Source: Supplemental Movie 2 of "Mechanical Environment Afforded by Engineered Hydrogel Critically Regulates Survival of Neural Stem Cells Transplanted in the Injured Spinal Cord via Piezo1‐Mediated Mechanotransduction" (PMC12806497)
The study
The authors transplant rat neural stem cells (NSCs) with a hydrogel into the injured spinal cord. They also culture NSCs on substrates of different stiffness to test how the mechanical environment affects the cells.

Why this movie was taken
It shows NSCs on an ordinary culture dish, for comparison with NSCs on soft and stiff hydrogels. The text says plastic dish; the methods mention glass-bottom coverslips. The primary NSCs come from the spinal cord of embryonic day 14 rats and were plated for 24 h. They were loaded with the calcium dye Fluo-4 AM (green, brighter when intracellular calcium rises). No drug or stimulus is described for this movie. Single panel, laser scanning confocal microscope; by the methods, one image per second for 1 min, with no clock printed. Scale bar 20 µm. White arrowheads are fixed in place; the paper does not say what they mark.

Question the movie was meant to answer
What does intracellular calcium do in unstimulated NSCs over one minute, and does it differ from cell to cell?

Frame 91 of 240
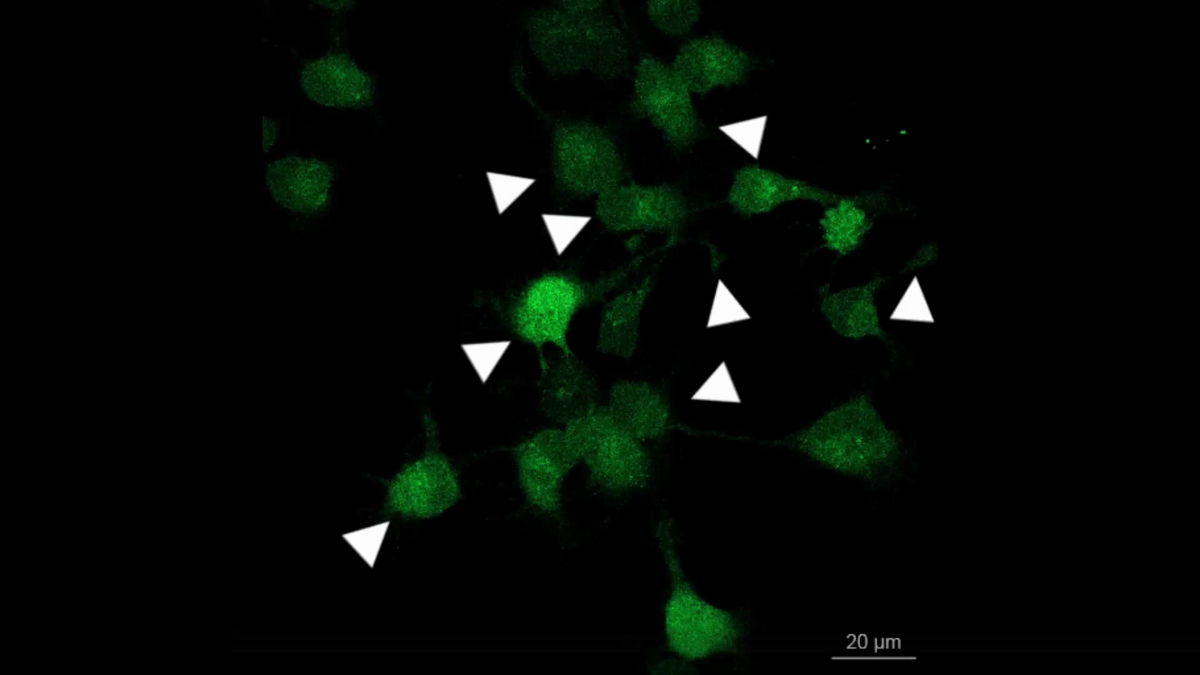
These neural stem cells from embryonic rat spinal cord have settled on a rigid dish and put out thin processes, several of which reach toward neighbouring cells. A resting cell keeps cytosolic calcium near 100 nM by pumping it out across the plasma membrane and into the endoplasmic reticulum. In other neural progenitors, brief openings of IP3 receptors on that store, or of plasma-membrane channels, including stretch-sensitive Piezo1, produce spontaneous transients that can influence proliferation and differentiation. With no stimulus described, the movie asks whether such events arise on their own, and whether cells fire together or separately.

At this moment the cells differ: one soma, with short processes reaching down to a dim neighbour, has by far the strongest Fluo-4 signal, while most others are low to moderate. That cell may be in a calcium rise, but Fluo-4 is not ratiometric, so heavier dye loading or a thicker cell body could look the same; only a change over time can decide. Its dim neighbour gives no sign of a shared elevation. A small, knobbly, fairly bright cell beside a process-bearing one is perhaps rounding up or stressed. The bright specks in some somata may be dye trapped in organelles rather than local calcium release.

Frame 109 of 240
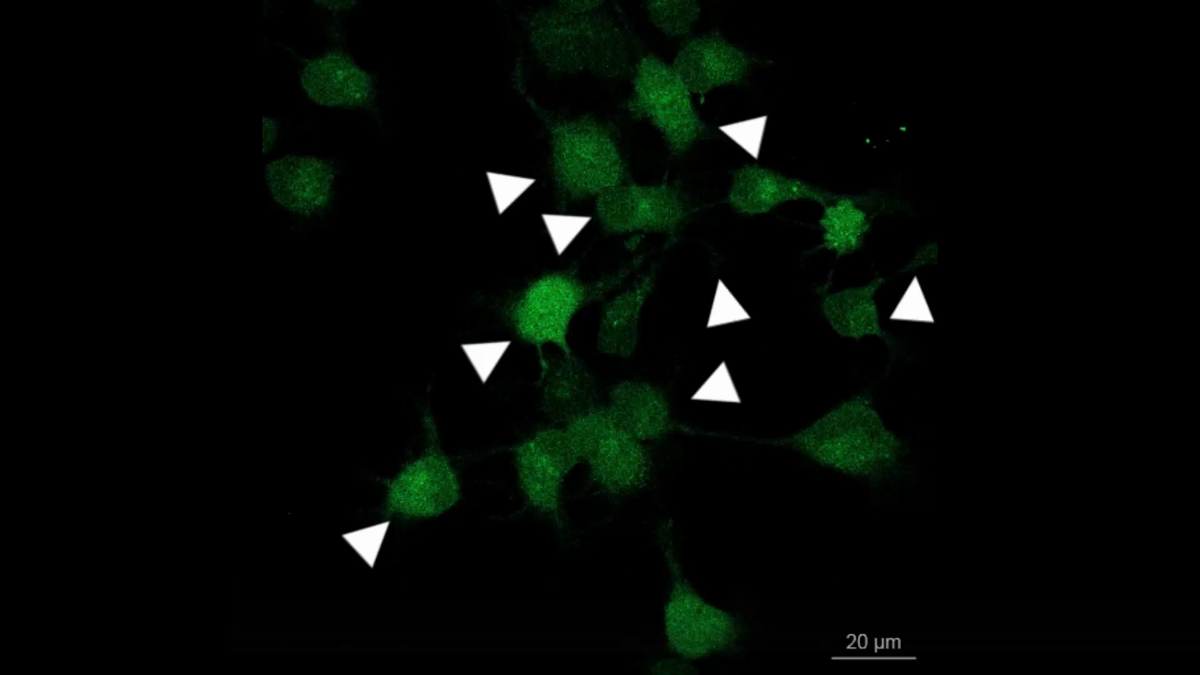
These cells are changing calcium separately. The brightest soma loses about a third of its Fluo-4 signal over two scans, then regains nearly a fifth in the third, still the brightest. (A scan is one second at the stated rate, or about 2.4 s if the 25 scans shown fill the stated minute.) Its earlier glow therefore probably included a real calcium elevation, cleared by SCERA-type and plasma-membrane pumps before supply picked up again; the rest may be heavier dye loading or a thicker soma. Meanwhile the large round soma above it and the elongated cell farther up start to rise in the second scan and end about a third and a quarter brighter.

The quiet cells dim together by about 8%, which bleaching or dye loss could explain, but neither can make neighbours change in opposite directions.

A process leading to the large round soma brightens for one scan before that soma's clearest rise, then fades. Calcium may have entered or been released locally in the process and then spread inward, but the order alone does not prove it. The curved process at the centre fades, and the lowest cell brightens slightly and then loses a third of its signal. The bright cell's dim neighbour shows no rise, and no wave crosses the group.

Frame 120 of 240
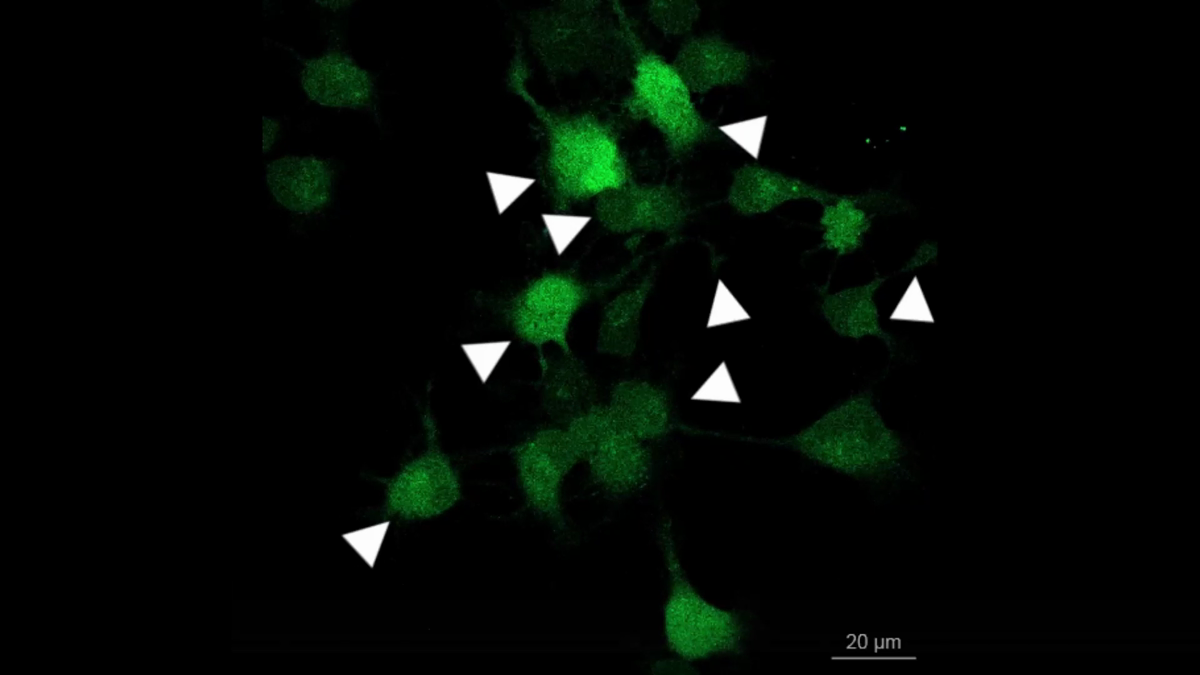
Two cells are now in a clear calcium rise. The large round soma and the elongated cell above it climb steeply in each of two new scans, the round soma to more than twice its level at the start of the interval, and both overtake the formerly brightest soma, which rises a little more and then slips back. At the stated rate this takes two seconds. The slow start seen earlier followed by this steeper climb would fit calcium-induced release through IP3 receptors, but channel entry, including voltage-gated entry, could look similar.

The processes of both cells brighten too, so the rise is not confined to the somata. In the round soma, Fluo-4 is strongest on the side away from its process, which weakens the earlier idea of inward spread from that process. This patch may mark local release, or a nucleus or thicker region giving more dye signal.

Their near-simultaneous rise could reflect a shared signal or coincidence. Far from them, the lowest cell regains the signal it had lost, rising by almost half over the same two scans, so a third soma is fluctuating as well. The soma touching the round cell stays low, as do most others, arguing against general spread through contacts.

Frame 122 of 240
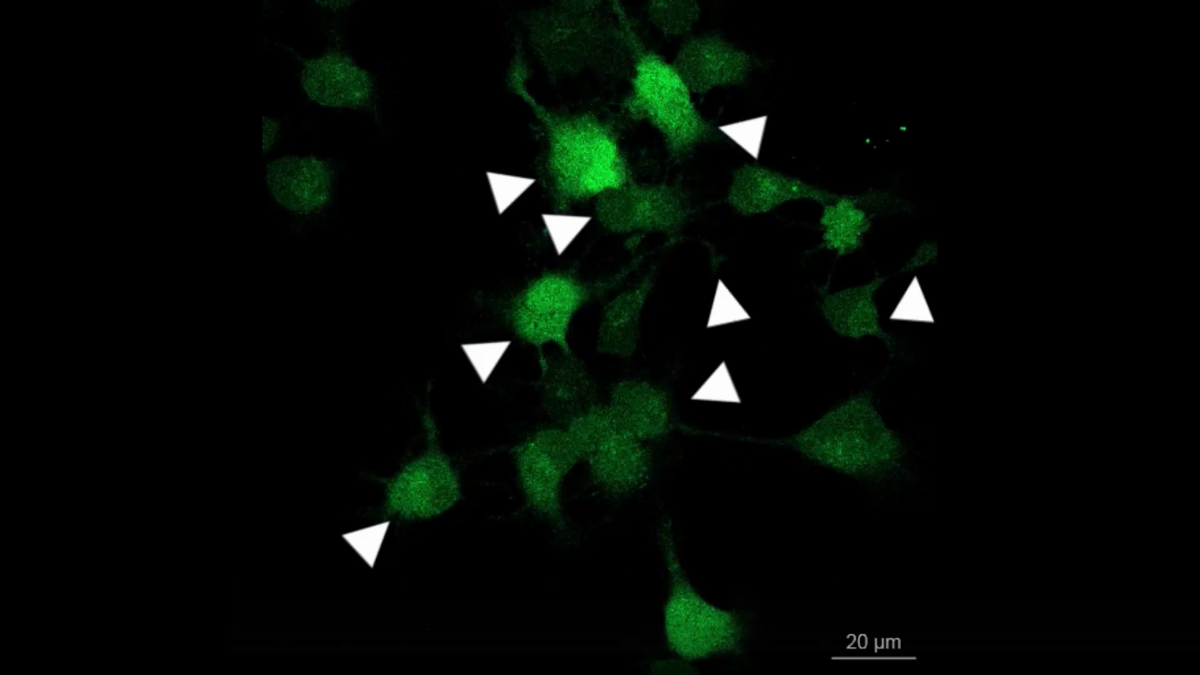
The system does not visibly change here: the large round soma and the elongated cell above it keep their raised Fluo-4 signal, and the formerly brightest soma and the quiet cells around them hold their levels. These frames show the same single scan, since a new image appears only every six frames or so. The stillness therefore cannot show that calcium has reached a plateau, in which release or entry balances removal by pumps; the two cells could equally be near their peak or still rising.

The same limit applies to the preceding rise. Its slow start and steeper finish rest on about four separate scans, enough to show that both cells accelerated but too few to identify calcium-induced release, and a lag shorter than one scan between the two cells would be missed.

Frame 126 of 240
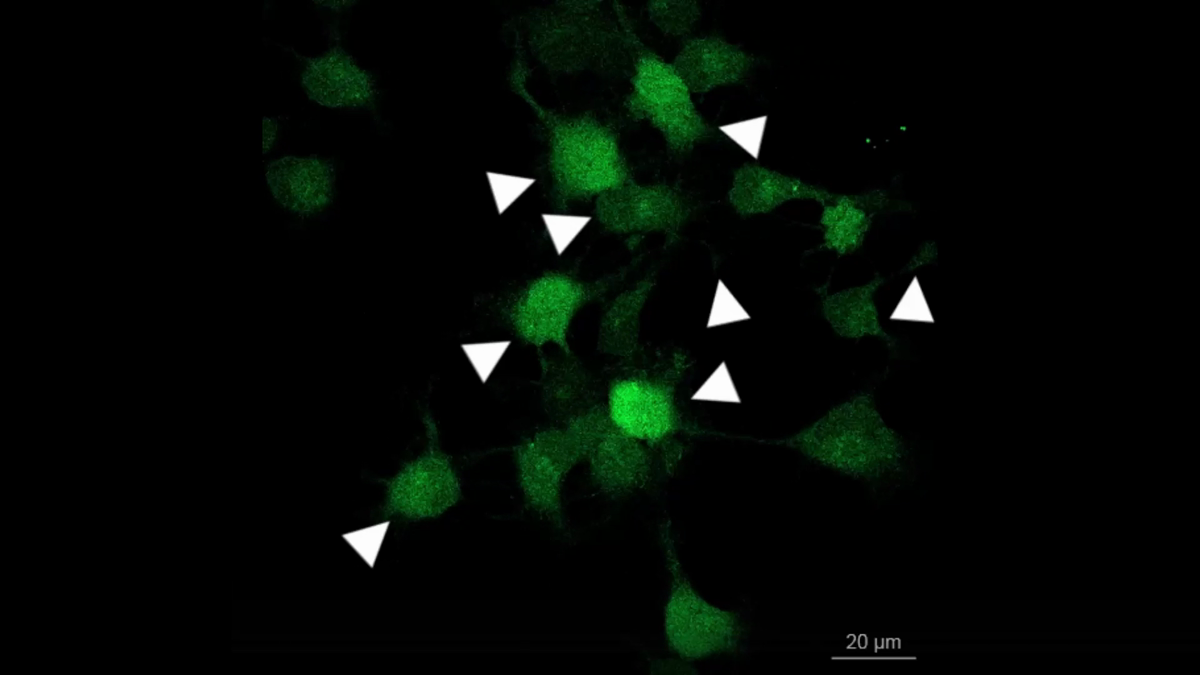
A third cell now fires its own calcium transient. In the tight cluster, one soma goes from near its neighbours' level to the brightest in the field, more than a threefold jump, while the somata pressed against it stay low, so the rise does not visibly pass through these contacts. Fine protrusions around it also light up, probably because calcium rises in them too. All this happens in one new scan, one second at the stated rate. Such an abrupt rise would suit voltage-gated entry or synchronized store release, but the sampling cannot separate them.

Meanwhile the large round soma and the elongated cell both lose about a quarter of their signal, so their peak was brief, with removal now outpacing supply, though both remain well above where they began. The round soma's bright patch evens out, making a fixed nucleus or thicker region a less likely cause than a local calcium difference. The lowest cell also drops back by about a quarter. Quiet cells lie between the first pair and the new responder, giving no sign of a relay.

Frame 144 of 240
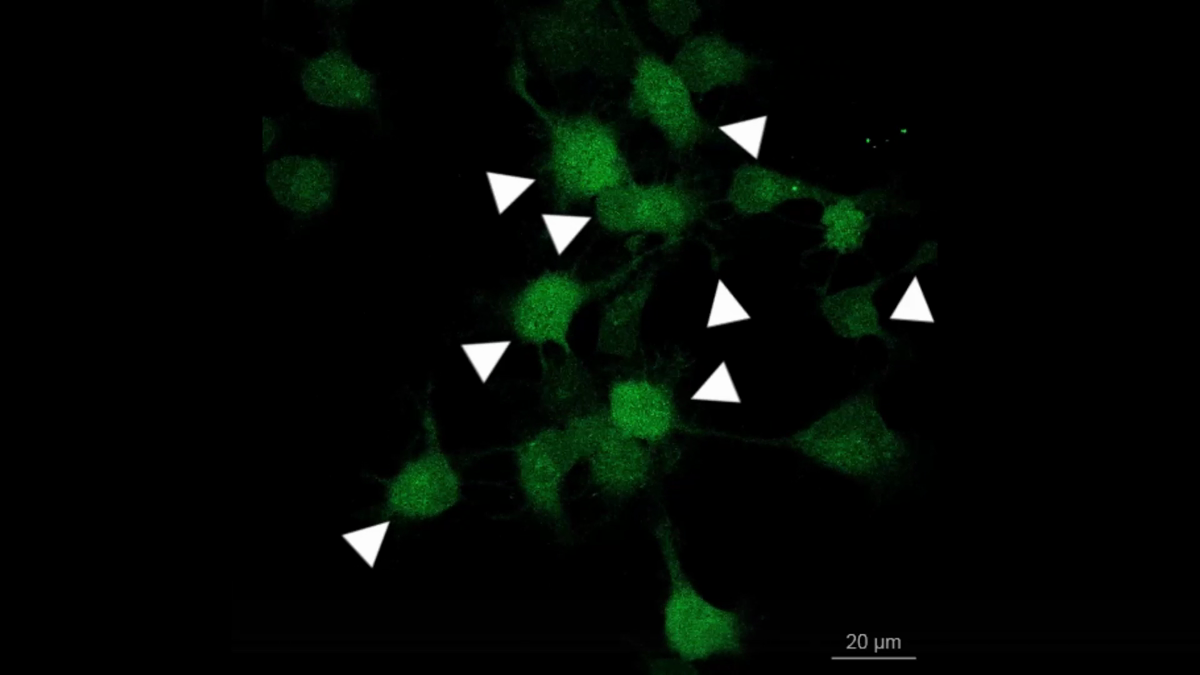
The transient in the cluster cell is already being cleared, while the soma touching the large round cell, quiet until now, starts to rise. The cluster cell holds a high Fluo-4 signal for two scans (two seconds at the stated rate), then drops within one scan and levels off at about twice its neighbours' level. SERCA and plasma-membrane pumps have probably overtaken a supply that mostly shut off; slow unbinding from the dye or continued entry could explain the remainder. The elongated cell dims further. The round soma loses less than a tenth, hardly more than the quiet cells do, so its calcium is probably being held up rather than cleared.

Fine processes around the newly rising soma brighten before its body, which lights most on the side away from the round cell. This fits calcium entry or release in processes spreading inward better than passage across that contact, though which cell owns each process is unclear. Its delayed rise nevertheless weakens my earlier argument against spread through contacts.

The lowest cell dips and then rises by about 40%, with its process. Its last three peaks are each four scans apart, so it is probably oscillating, as store release or channel entry alternating with removal could produce, while the other cells stay out of step.

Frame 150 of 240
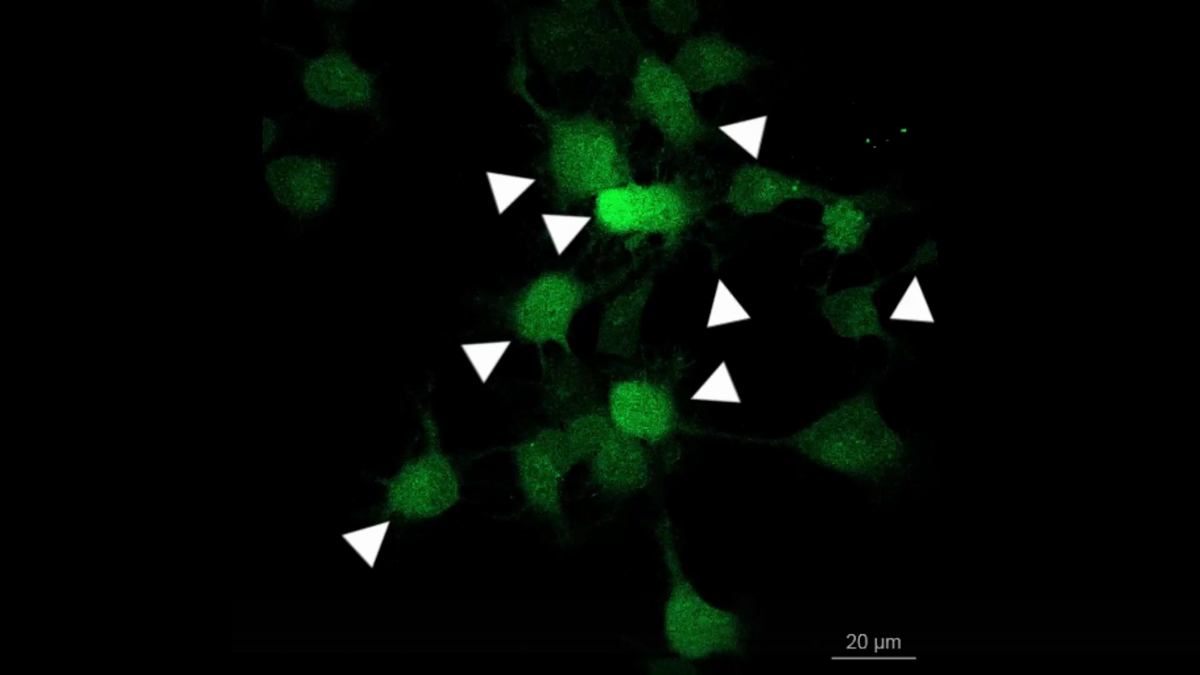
The soma touching the large round cell now fires a full calcium transient. Its signal jumps to the strongest in the field in one new scan (one second at the stated rate), after a smaller step one scan earlier. This suits rapid channel entry or synchronized store release, like the cluster cell's rise, but with a visible lead-in.

The end against the round cell, previously dimmer, roughly triples and now outshines the far end, which gains about half. Calcium may have spread into a nucleus there, where dye can respond differently, or this may be two abutting cells. The round cell itself is no brighter, so its own calcium is not rising alongside, though a delayed signal across the contact remains possible.

Short protrusions around the firing soma brighten too, whereas the longer diagonal process dims. That process joins the formerly brightest soma, whose signal holds, and may belong to it, weakening my earlier case for inward spread. The cluster cell rises again by about a tenth, so its supply has not fully shut off, and the lowest cell falls from its latest peak. Most others remain quiet.

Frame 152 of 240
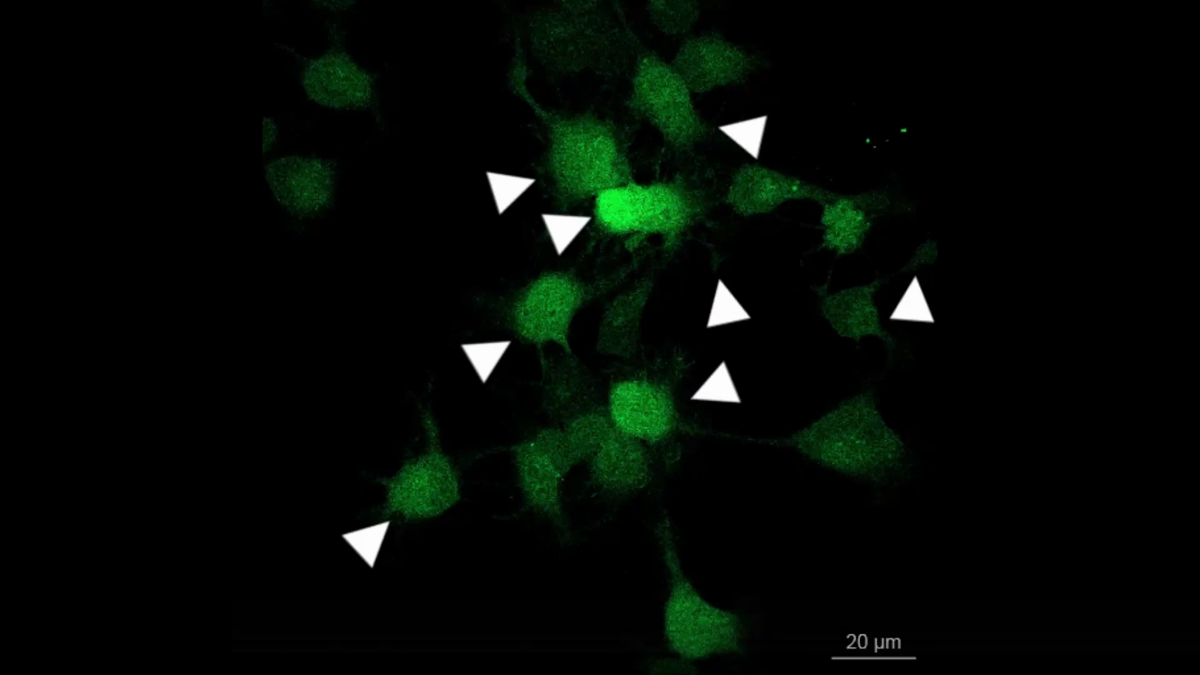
The system does not visibly change here. The soma touching the large round cell stays high, strongest at the end against that cell, and the round cell, the cluster cell and the quiet cells hold their levels. These frames repeat a single scan, so the stillness cannot tell us whether the firing cell has peaked or whether supply now balances removal.

For the same reason, the uneven Fluo-4 signal along this soma is not yet shown to be lasting. The soma is a little over 20 µm long, and buffered calcium in cytoplasm generally needs seconds to even out over that distance, so a release or entry site at one end could still produce this gradient. If the signal evens out in later scans, that would favour a local source; if the two ends keep separate time courses, two abutting cells become more likely.

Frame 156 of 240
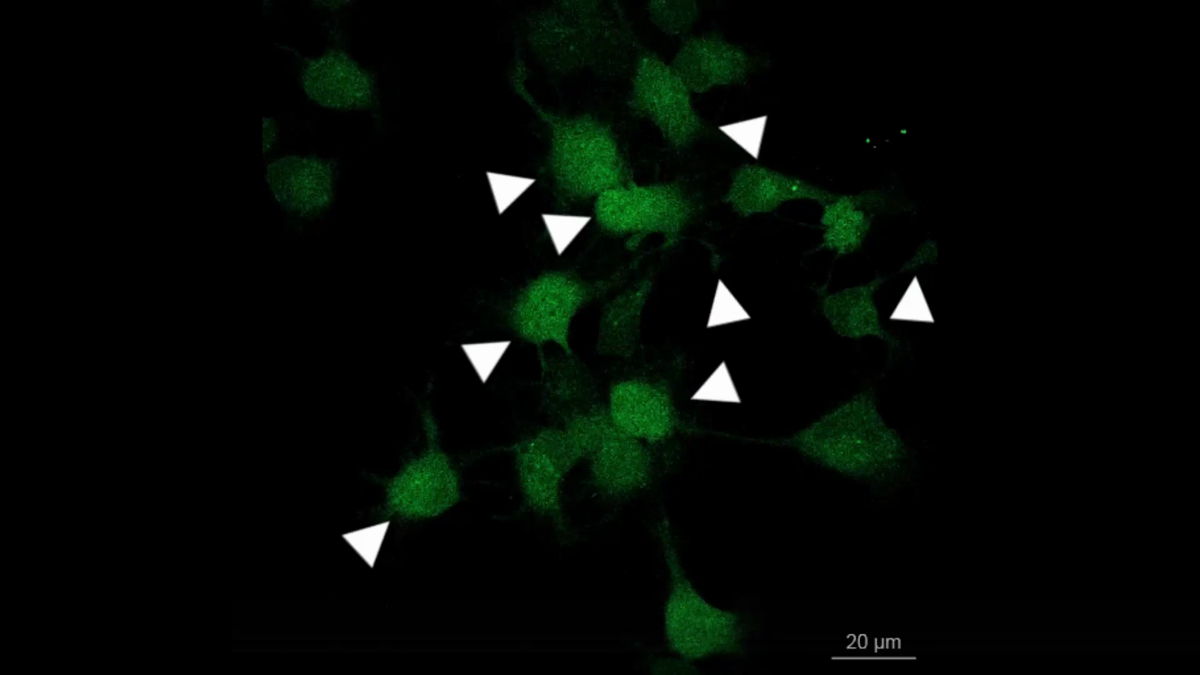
The soma touching the large round cell now ends its transient, losing about 60% of the added Fluo-4 signal within a single scan. Its peak was seen in only one scan (one second at the stated rate), shorter than the cluster cell's two. Such a fast fall means the calcium supply shut off, as when channels close or inactivate, while SERCA and plasma-membrane pumps, probably helped by buffering and diffusion, cleared what remained.

The end against the round cell falls most in absolute terms, but both ends lose a similar share of their rise and that end stays the brighter. The gradient has therefore not evened out, and this scan does not decide between a local source, a nucleus and two abutting cells.

The round cell shows no delayed rise, so the transient has not visibly crossed that contact. Instead it drops by about a sixth, its steepest fall since just after its peak, as if the supply holding its calcium up were now failing. The cluster cell falls by a quarter, ending its small second rise.

A thin curved process below the firing soma becomes clearer at its tip as that soma dims, perhaps from local calcium entry. Most other somata hold steady.

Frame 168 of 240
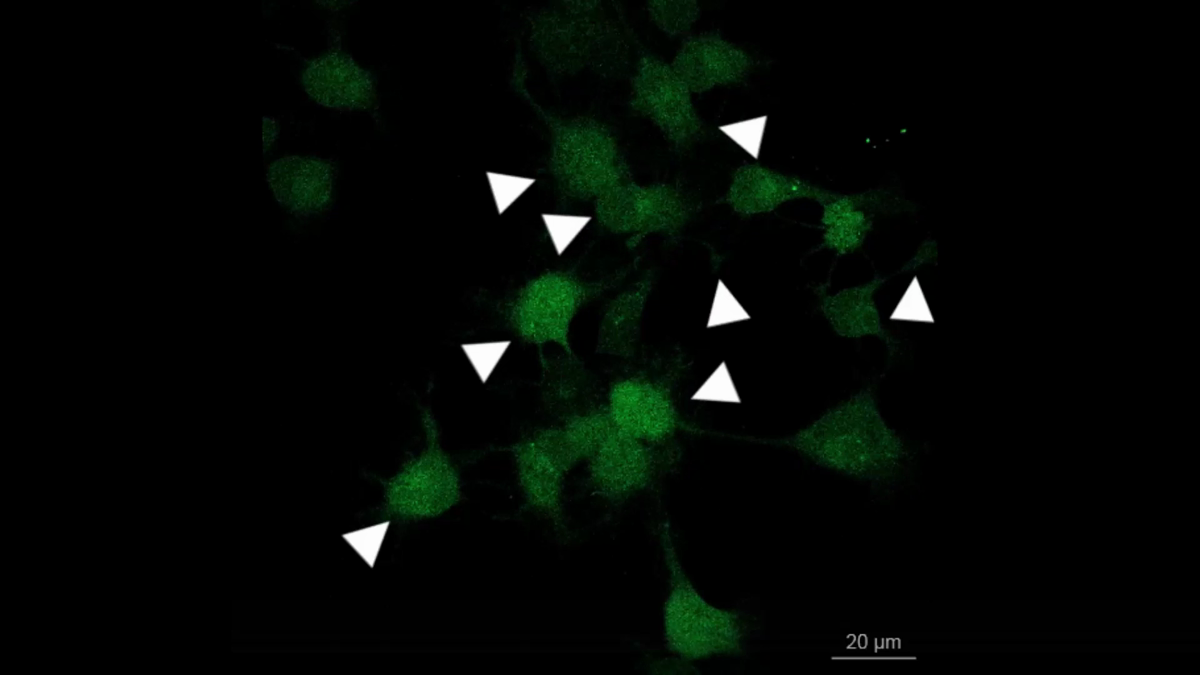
The soma touching the large round cell finishes clearing its calcium, falling in two scans (two seconds at the stated rate) to about its low level before it fired. Continued pumping by SERCA and the plasma membrane, with slow release from cytosolic buffers, probably explains this tail. The end against the round cell, strongest at the peak, is now dimmer than a patch near the middle, as it was before firing. Such a large swing at one end suggests a nucleus, where Fluo-4 can respond differently, or a separate abutting cell, although a local source is not excluded.

The large round cell loses well over a third of its signal, and its upper process and the elongated cell dim too, so both cells are now clearing the calcium of their much earlier transient. The formerly brightest soma and the cluster cell each brighten modestly for one scan, then fade, too little to call full transients. At the end, the small soma beside the cluster cell and the soma below it begin to brighten together.

The remaining quiet cells keep dimming in parallel and have now lost about a quarter of their first signal. Bleaching or dye loss therefore adds to every slow decline here, but it cannot account for the round cell's much steeper fall.

